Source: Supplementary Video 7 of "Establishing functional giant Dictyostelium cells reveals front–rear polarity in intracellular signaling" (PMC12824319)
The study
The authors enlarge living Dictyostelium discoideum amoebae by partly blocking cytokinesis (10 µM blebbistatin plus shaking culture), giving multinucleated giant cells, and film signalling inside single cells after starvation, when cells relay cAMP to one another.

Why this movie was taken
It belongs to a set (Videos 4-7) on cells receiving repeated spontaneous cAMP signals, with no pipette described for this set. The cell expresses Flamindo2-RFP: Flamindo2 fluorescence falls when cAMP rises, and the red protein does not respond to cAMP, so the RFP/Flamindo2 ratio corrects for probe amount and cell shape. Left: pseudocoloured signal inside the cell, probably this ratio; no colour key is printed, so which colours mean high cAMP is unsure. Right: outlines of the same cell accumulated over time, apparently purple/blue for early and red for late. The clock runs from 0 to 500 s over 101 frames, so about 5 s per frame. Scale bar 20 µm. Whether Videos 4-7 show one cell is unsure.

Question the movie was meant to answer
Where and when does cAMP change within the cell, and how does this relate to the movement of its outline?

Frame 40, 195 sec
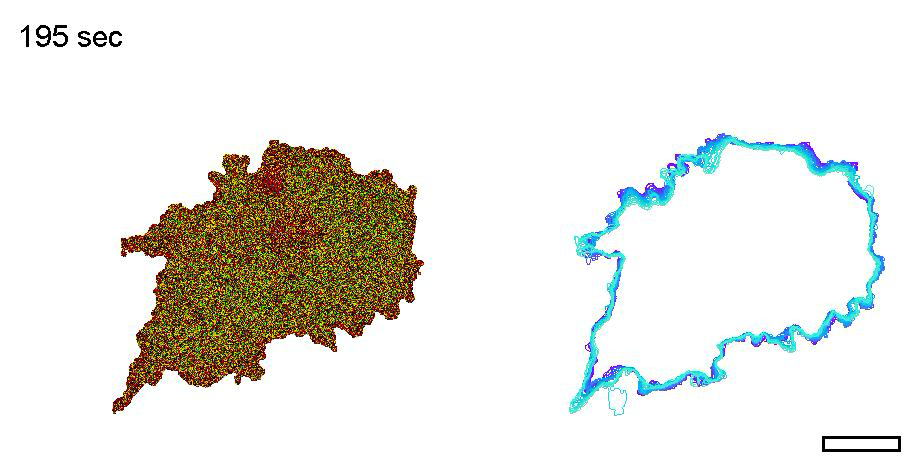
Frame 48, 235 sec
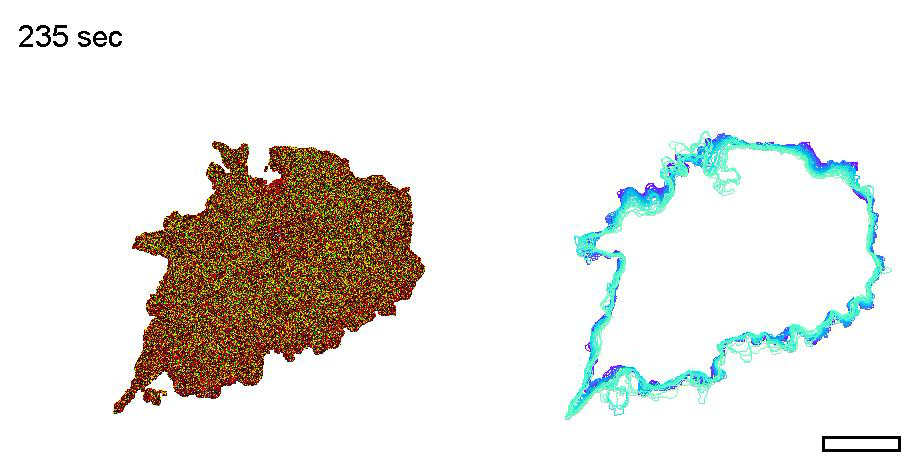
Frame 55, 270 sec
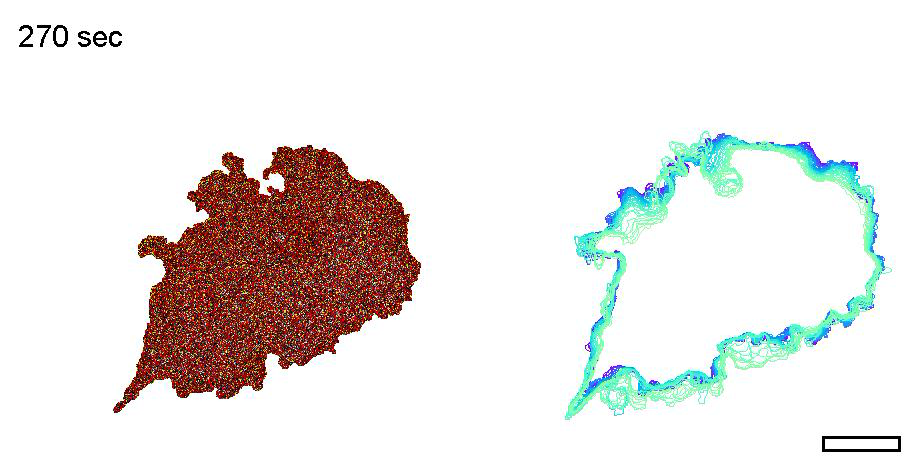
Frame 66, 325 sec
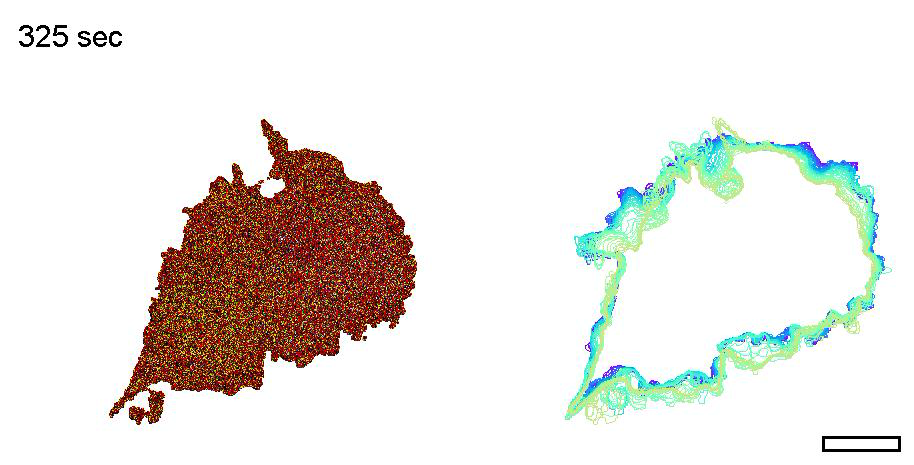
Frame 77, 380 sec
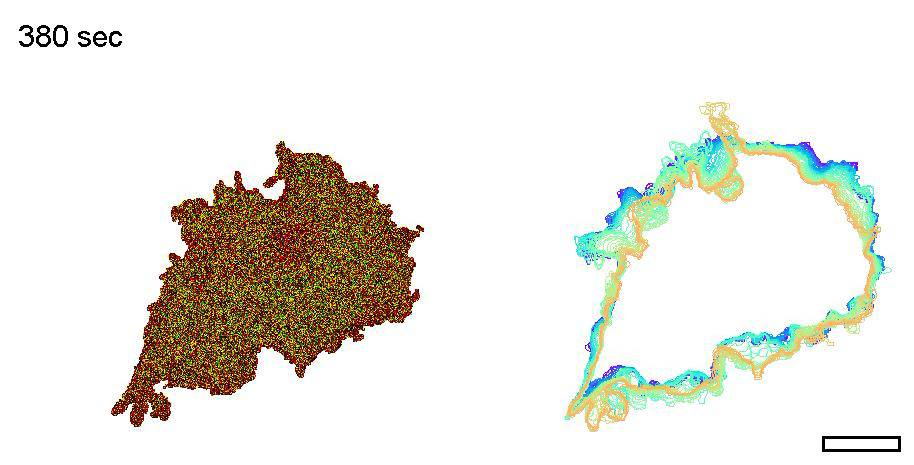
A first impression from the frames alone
Rise and recovery travel along different axes, so pulse duration varies across the cell. Seen: the rise reaches the lower-left, lower side and right margin early and the upper side last; recovery starts lower-left and ends at the right margin. The right therefore stays high roughly 20 s longer than the lower-left despite a similar onset. Inference: one passing stimulus with one fixed response time everywhere would make recovery repeat the order of the rise. Uneven RegA, uneven ACA adaptation, or an external stimulus that persists on the right would break this.

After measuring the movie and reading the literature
CAMP rises and falls along different cell axes
In one giant amoeba, the internal signal cAMP rose from the bottom of the cell upwards but faded from left to right, so the right side stayed high about 9 seconds longer; the authors already plot both directions in a supplementary figure.

A starving Dictyostelium cell that receives a cAMP pulse makes cAMP inside and then clears it. The first reader noticed that in this giant cell the two steps run along different axes. They do, in 3 of 4 filmed pulses of one cell. What causes it is untested, because outside cAMP was not imaged and no clearance pathway was perturbed.

In this movie the rise sweeps from the bottom upwards: lower left and right reach half-rise at about 240-241 s, the upper side at 249 s. The fall sweeps from left to right: half-fall at 324 s in the lower left, 335 s on the right. The axes differ by about 100 deg (interval 76-117), and the right stays high 9.2 s longer than the left (5.5-11.7), about half the 20 s the reader gave. Noise, clipping, a two-frame colour jump and a dark patch do not produce this. Duration does correlate with amplitude, but the left-right gradient remains when amplitude is included.

Pulses 2 and 3 repeat the pattern (70 deg each). Pulse 1 does not: 12 deg, with an interval that spans zero. So one stimulus with a fixed response time is enough for the first pulse and fails for the later three. The likeliest reading is that onset marks where the outside signal arrives and recovery follows a separate internal asymmetry. A stimulus departing along another axis remains a live alternative, and RegA, ACA adaptation and vesicles cannot be separated.

The finding is in the paper. Supplementary Fig. 11d maps this very pulse with increase from bottom to top and decrease from left to right, 89 deg apart; my angles agree within about 11 deg. The text describes the decrease site shifting over pulses, and a pipette experiment separates rise from fall. Unequal pulse length also follows from the authors' Table S4, where the front pulse is longer than the rear in 3 of 3 recordings.

Little is left as new. I found no duration map in what I read, and no remark that recovery here begins on a flank. Using the drift during each pulse, the recovery origin is nearer the front than the rear in 4 of 4 pulses, which fits poorly with the drawn model of decay from the rear. But the cell drifts at only about 0.02 µm/s, one pre-pulse window reverses the result for pulse 2, and it is a single cell.

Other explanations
1. The external stimulus leaves along another axis (curved wave, neighbours, uneven extracellular phosphodiesterase). For: the outside field is unmeasured. Against: it needs arrival and departure about 100 deg apart, with departure turning while arrival stays fixed. About 30%; not excluded.

2. Amplitude or sensor saturation. For: duration correlates with amplitude in pulses 2-4 (rho 0.48-0.58). Against: with position in the fit, larger amplitude goes with earlier, not later, fall in pulses 2-4, and the left-right fall gradient persists (0.22, 0.55, 0.32 s/µm). About 5% as main cause.

3. Clipping, thickness, movement or noise. Against: 0.4% near-white pixels, noise null far below the data, and the authors' ratio heatmaps show the same directions. Under 5%.

4. One passing stimulus with one fixed response time. Rejected for pulses 2-4; adequate for pulse 1 (rho 0.74, almost no duration gradient).

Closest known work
PMC12824319 (source, opened): nearest. Same cell, same pulse, separate rise and fall directions plotted. Left over: only the explicit duration map and the flank position of the recovery origin.

PMC5445419 (opened, passages): ACA mRNA and protein accumulate at the posterior. Spatial asymmetry of relay machinery, but no intracellular cAMP timing in the passages read.

PMC11988041 (opened, passages): RegA and GbpB degrade intracellular cAMP and are listed as cytosolic; cyclase adapts. Background for the mechanisms, no within-cell timing maps in the passages read.

PMC6345914, PMC6478855, PMC4938087: not opened, search openings only; cAMP waves in populations or multicellular stages. Five searches returned no other within-cell map of rise and recovery, which covers only the openly licensed literature.

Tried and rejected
Tested, none removes the effect: clipping, the 385-390 s colour jump, the dark red patch, amplitude, threshold, colour index, noise null, and resampling of coarse tiles. Corrected: the 20 s excess on the right is 9.2 s at half height. Placing the videos on one clock by outline matching gave only one likely overlap, Video 5 at 235 s with Video 6 frame 1 (IoU 0.95), so the order of pulses rests on the paper's legend. Video 3 was not quantified, because the comparison sought was with repeated pulses.

